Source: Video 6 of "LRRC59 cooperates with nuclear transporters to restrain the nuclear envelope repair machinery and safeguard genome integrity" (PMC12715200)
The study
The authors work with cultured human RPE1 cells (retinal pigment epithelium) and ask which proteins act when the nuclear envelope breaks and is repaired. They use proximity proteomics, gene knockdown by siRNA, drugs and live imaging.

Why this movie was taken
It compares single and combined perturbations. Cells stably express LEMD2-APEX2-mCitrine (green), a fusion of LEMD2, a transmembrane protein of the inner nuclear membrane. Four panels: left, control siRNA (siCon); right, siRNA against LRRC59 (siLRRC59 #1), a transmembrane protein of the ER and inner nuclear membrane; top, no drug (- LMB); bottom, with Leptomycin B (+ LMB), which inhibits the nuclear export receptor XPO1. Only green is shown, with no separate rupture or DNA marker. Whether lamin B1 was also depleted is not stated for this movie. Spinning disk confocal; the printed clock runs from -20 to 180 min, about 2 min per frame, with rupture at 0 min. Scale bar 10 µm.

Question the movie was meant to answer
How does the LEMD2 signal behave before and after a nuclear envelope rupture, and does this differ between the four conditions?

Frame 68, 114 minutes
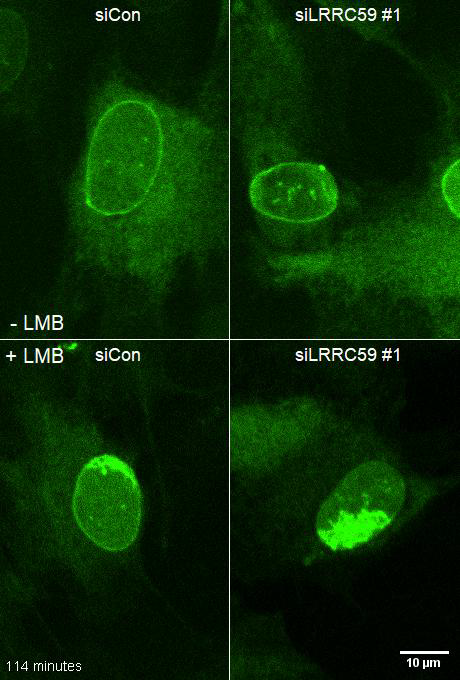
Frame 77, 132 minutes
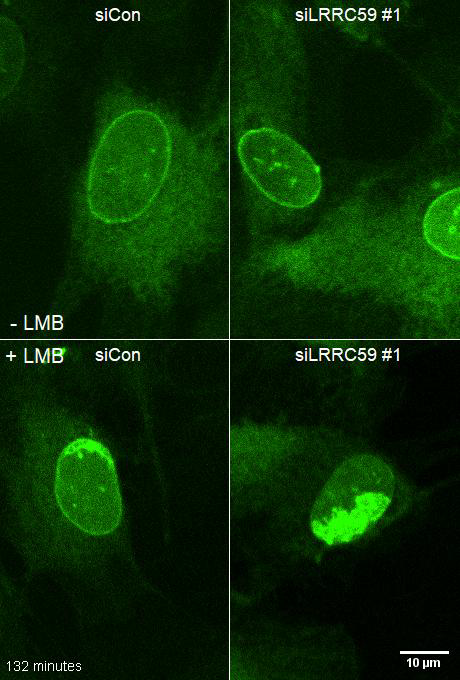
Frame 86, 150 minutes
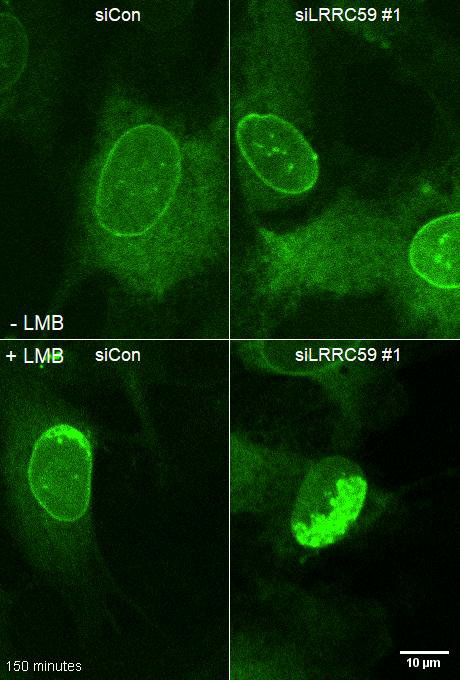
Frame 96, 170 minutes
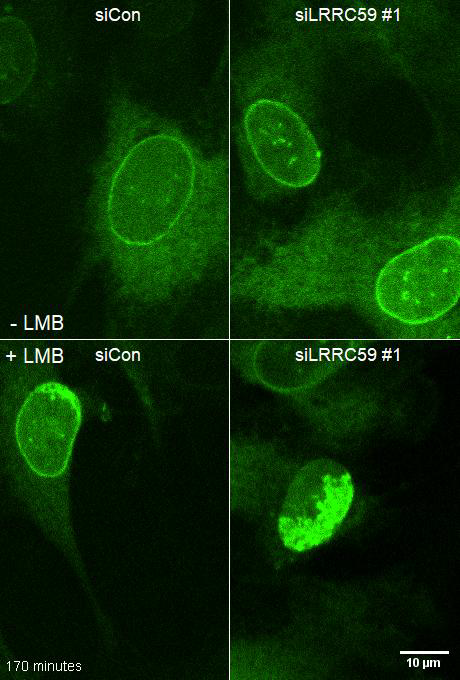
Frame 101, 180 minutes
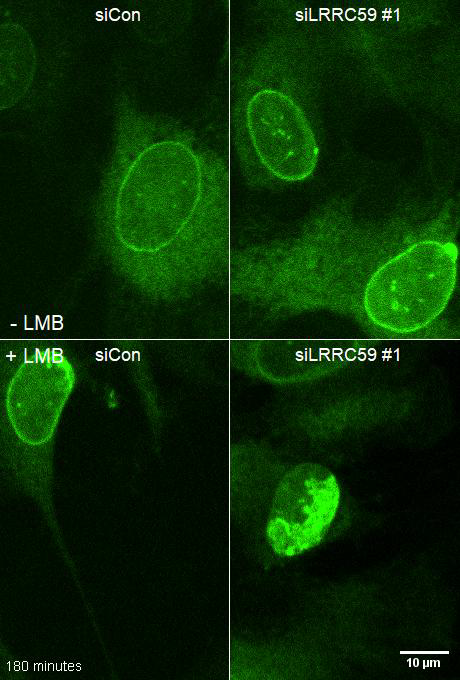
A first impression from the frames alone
Only the control refills its drained rim, although nuclear export is still blocked. Frames: both far rims fade within about 20 min of rupture. The control rim brightens from about 114-132 min, nearing its earlier level by about 164 min, as its crescent dims. The depleted rim stays very faint to the end. Established: ESCRT-III polymers can be taken apart by the VPS4 ATPase. Inference: the control deposit appears reversible without XPO1 export, which a simple picture of trapped CHMP7 driving irreversible assembly does not predict. LRRC59 may help release LEMD2, or a larger deposit may simply hold more.

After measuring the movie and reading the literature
Drained nuclear rim refills only in control
In one control cell given an export-blocking drug, a membrane protein that had been drained from the nuclear edge into a patch at a rupture later returned to the edge as the patch shrank, while in the one LRRC59-depleted cell shown the patch kept growing and the edge did not refill.

First, what is missing: there is one nucleus per condition, no rupture or export reporter, and no way to follow patch LEMD2. The observation is measured; its cause is untested.

LEMD2 normally lines the inner nuclear membrane. At a rupture it gathers with CHMP7 and later disperses. With the exporter XPO1 inhibited, the gathering can spread. The first reader saw both drug-treated nuclei lose LEMD2 opposite the break, and only the control regain it.

That holds in 1 of 1 control and 1 of 1 depleted nucleus. Control far-rim excess falls from 35 to 13 units by 14-24 min, stays at 14-16 until 112 min and reaches 36.6 by 158-166 min, turning at 110 min. The depleted rim falls from 24 to 9 and never refills, although its near-zero final value partly reflects glare and late blur. The undrugged control is steady until about 166 min. An undrugged control in Video 3 declines only by about a quarter.

The refill is probably LEMD2 returning from the patch. The patch loses a third of its area; the near half loses 42 units, the far half gains 43, and the total stays flat. But the patch is saturated, and it begins shrinking 50 min before the far pole brightens. Refill runs from patch to pole on one side only; on the other it is simultaneous, so supply from the ER is not excluded. Narrowing is not the main cause: at equal area the rim reads 13 early and 37 late. The final overshoot may be geometric, and early blur may exaggerate the loss.

Why the cells differ is open. At similar patch area (630 and 686 px) the rims read 9 and 37, but one patch was growing and the other shrinking. The control nucleus regrows before its rim refills while the depleted one shrinks, so unequal resealing is a serious rival. Chance is too: only about 17% of control + LMB ruptured cells spread at all.

The paper prints these cells in Fig. 7a, with the control rim visibly back at 180 min. The passages read describe spread only; Fig. 7c plots maxima and Supp. Fig. 6F only depleted cells. Its model already has LRRC59 and XPO1 together breaking down the condensate, and focus decay and rescue are shown without drug. Dispersal of LEM2 clusters through CHMP7 in mitosis and Vps4 in yeast is known.

So the reversal is real in this one control nucleus and visible but, in what I read, unremarked in print. It hints that export is not strictly needed for disassembly; that is not shown.

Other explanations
1. Focus or narrowing: about 15% as main cause, probably contributing late. For: area falls from 5577 to 5056 px as the rim rises; the cell becomes spindle-shaped; overshoot after 168 min. Against: at matched area (5198 px at 14-24, 5191 px at 158-166 min) the rim reads 13.1 and 36.6; edge width from 54 min on is 2.1-2.6 px, like 2.3 before rupture. The 14-40 min edge is softer (3.7-3.9 px), so early loss may be partly blur.
2. New or ER-derived LEMD2: about 25% as main source. For: nuclear total rose from 563 to 634 while the patch grew, so supply from outside this plane or nucleus happens; one side of the rim refills simultaneously, as uniform supply would give. Against: the total is flat during refill. Saturation weakens that argument.
3. Larger deposit holds more: about 25% for the difference. Against: depleted patch 630 px at 54-72 min reads 9.2; control patch 686 px at 158-166 min reads 36.6. But at 54-72 min the control itself, with about 1030 px, read 14.5; one patch was growing and the other shrinking, so size is not isolated.
4. Control resealed, depleted did not: about 40%, compatible with the best explanation. For: control area drops 6107 -> 5074 px, regrows to 5577 px by 96-112 min, just before refill; the depleted nucleus shrinks 6319 -> 5381 px. Video 7's depleted + LMB nucleus loses NLS signal (254 -> 120) and regains part (182; rough box measure). No marker here.
5. Cell-to-cell variation: cannot be excluded at 1 against 1. Supp. Fig. 6E makes it real: only about 17% of control + LMB ruptured cells spread at all, and about half of depleted ones do not.
6. Poor plane in the depleted nucleus: possible contributor, since its edge blurs late. A neighbour in the panel keeps a bright rim, so the field is not wholly out of focus.

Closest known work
Nearest: PMC12715200 (source, opened): same cells in Fig. 7a; LRRC59 speeds LEMD2 dissolution at ruptures without LMB. Left as new: the time course and in-plane balance of reversal in one control nucleus under LMB, and the rim pool, neither plotted nor discussed in passages read.
PMC8324300 (opened, passages): CHMP7 needed to dissolve LEM2 clusters at mitotic exit. Same: LEM2 clusters normally disperse. Differs: mitosis, no rupture patch or rim refill.
PMC7139201 (opened, passages): fission-yeast Vps4 pulls Lem2 and Cmp7 apart; without Vps4, Lem2 is trapped in envelope clusters. Same: clusters trap the envelope pool. Differs: organism, no export block, no LRRC59.
PMC6461442 (abstract only): yeast Chm7 kept from Heh1 by Xpo1 export.
PMC10668030, PMC11445188 (abstracts only): LEM-2/CHMP-7 closure and rupture-repair imaging; no export-block reversal in what was read.

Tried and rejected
First masks locked onto wrong contours in the depleted panels; replaced, with keyframed centres for the depleted + LMB nucleus; the undrugged control keeps the first masks because the second failed there. First rim measure returned empty values; replaced. A fixed >150 deposit threshold levels off at about 115 min because the brightening rim enters it; replaced by a thick-patch measure. A two-sided test of refill order supported edge-to-pole spread on one side only, so that argument was weakened. Video 3 siLRRC59 tracking failed and is not used. Bleaching cannot explain a rise. Searches found no report of LEMD2 refill under LMB in open-access titles and abstracts.

